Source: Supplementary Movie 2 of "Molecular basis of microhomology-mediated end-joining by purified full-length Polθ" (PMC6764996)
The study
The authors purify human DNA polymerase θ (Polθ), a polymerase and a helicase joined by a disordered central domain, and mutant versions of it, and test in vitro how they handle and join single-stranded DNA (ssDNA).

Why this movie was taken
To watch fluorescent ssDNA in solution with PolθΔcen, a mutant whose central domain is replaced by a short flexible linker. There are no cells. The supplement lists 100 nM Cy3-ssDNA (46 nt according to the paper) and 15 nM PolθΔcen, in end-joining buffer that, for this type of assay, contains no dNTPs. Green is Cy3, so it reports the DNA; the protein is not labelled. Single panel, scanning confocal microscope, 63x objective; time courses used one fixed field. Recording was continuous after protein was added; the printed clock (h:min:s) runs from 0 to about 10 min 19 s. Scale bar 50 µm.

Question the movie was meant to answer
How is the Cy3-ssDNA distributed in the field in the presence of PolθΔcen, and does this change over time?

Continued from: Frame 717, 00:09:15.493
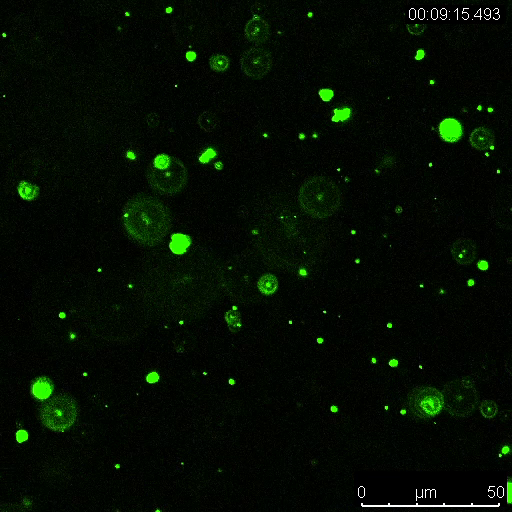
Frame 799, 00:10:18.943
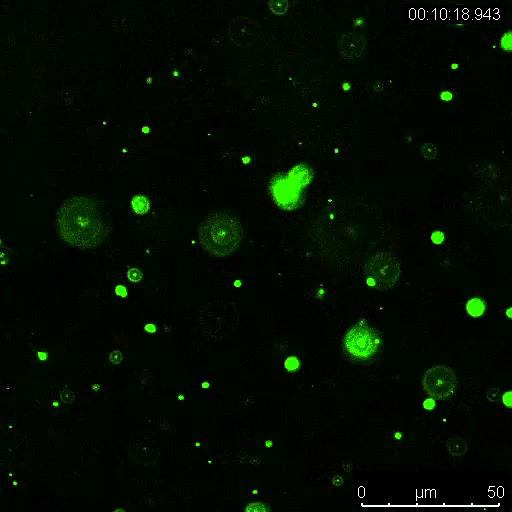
The PolθΔcen–DNA mixture ends the movie as suspended particles in sheared liquid, without loss of the particles or proven growth. The paired body now near the middle, nearly 20 µm long, looks fused but probably began as two: a bright body at about 3.9 µm/s caught a soft disc moving at 3.5, closing their centres from about 11 to 8 µm. Over the last 10 s they keep nearly the same pace while the disc sharpens into a bright lobe. A new join is possible, but two lobes remain and overlap in depth is not excluded.

The trailing body in an earlier trio closed onto the largest member, looked joined, then probably emerged ahead, another pass.

An elongated, lobed cluster still keeps its shape, fitting firmly linked strands, plausibly through PolθΔcen, although many bodies now look round and may be more compactly packed. Over ten minutes specks under 1 µm fall from over 300 to about 55 per view, while bodies wider than 4 µm rise from about six to fourteen, as coarsening would give. The haze, however, has climbed back to about half its starting level. Some strands may be leaving the particles, but out-of-focus light or detector settings could also raise it, so complete retention is not shown. The protein's role stays inferred.

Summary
PolθΔcen and short ssDNA form DNA-rich particles, probably because the protein's helicase and polymerase domains each bind ssDNA and multimers bridge many strands. Without dNTPs, synthesis should contribute nothing. Cy3-DNA is already gathered at 0:00 into many fine specks, micrometre-sized spots and lobed clusters up to about 9 µm, with a faint haze between them. A stream near 20 µm/s sweeps the unevenly mixed field in the first seconds, slows to about 1 µm/s by 0:25, and quickens again after 3:30 to roughly 4–5 µm/s from 4:45 on. From 0:00 to 4:00 the haze falls strongly and specks become fewer, while bodies wider than 4 µm stay at about six per view. Their number then rises to about 12 by 5:10 and 21 by 8:26, when aggregates of 14–20 µm are present. Shear tumbles particles and slides them past one another, and most apparent contacts that could be resolved proved to be passes at different depths. The largest aggregate keeps its joined lobes until it leaves the field by 9:08. At 10:19 particles persist with few specks, but the haze has partly returned. Growth by sticking is likely, but I saw no certain joining event.

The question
The movie answers partly. With PolθΔcen present, visible Cy3-ssDNA sits largely in discrete suspended particles from 0:00 to 10:19. The distribution does change: specks under 1 µm fall from over 300 per view to about 90 by 6:28 and 55 at the end, while bodies wider than 4 µm go from about six to 21 at 8:26 and 14 at 10:19. That fits progressive aggregation. Speck loss continues when faster flow shortens each particle's time in view, so bleaching alone is an unlikely cause. Still, flow replaces the population and a thin optical section samples it, so arrival from elsewhere, sinking or size sorting could contribute. Saturation prevents measuring how much DNA the particles hold. Without a protein-free control or protein label here, PolθΔcen's role remains inferred.

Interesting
1. Lobed aggregates tumble without rounding up; the 20 µm body keeps its shape from about 8:26 to 9:04. This suggests a cross-linked, slowly rearranging material. Fairly confident for tens of seconds. Test with Cy3 photobleaching recovery, mixing of two DNA colours, and salt or nuclease treatment.

2. The haze between particles falls to about a seventh of its starting level by 4:40, then climbs to half of it by 10:19, even as large bodies become fewer after 8:40. Early capture followed by partial release of DNA would fit, but bleaching, out-of-focus light or changed detector settings could mimic it. Low confidence. Test with fixed detector settings, a dye-only reference and fluorescence correlation spectroscopy between particles.

3. Particles exist at clock zero although DNA molecules outnumber protein about seven to one. Assembly may be very fast, with each protein complex holding several strands, or only some DNA may be captured. Moderate confidence in early assembly, low in stoichiometry. Test with stopped-flow scattering, a protein titration, DNA-only controls and pelleting to measure both components.

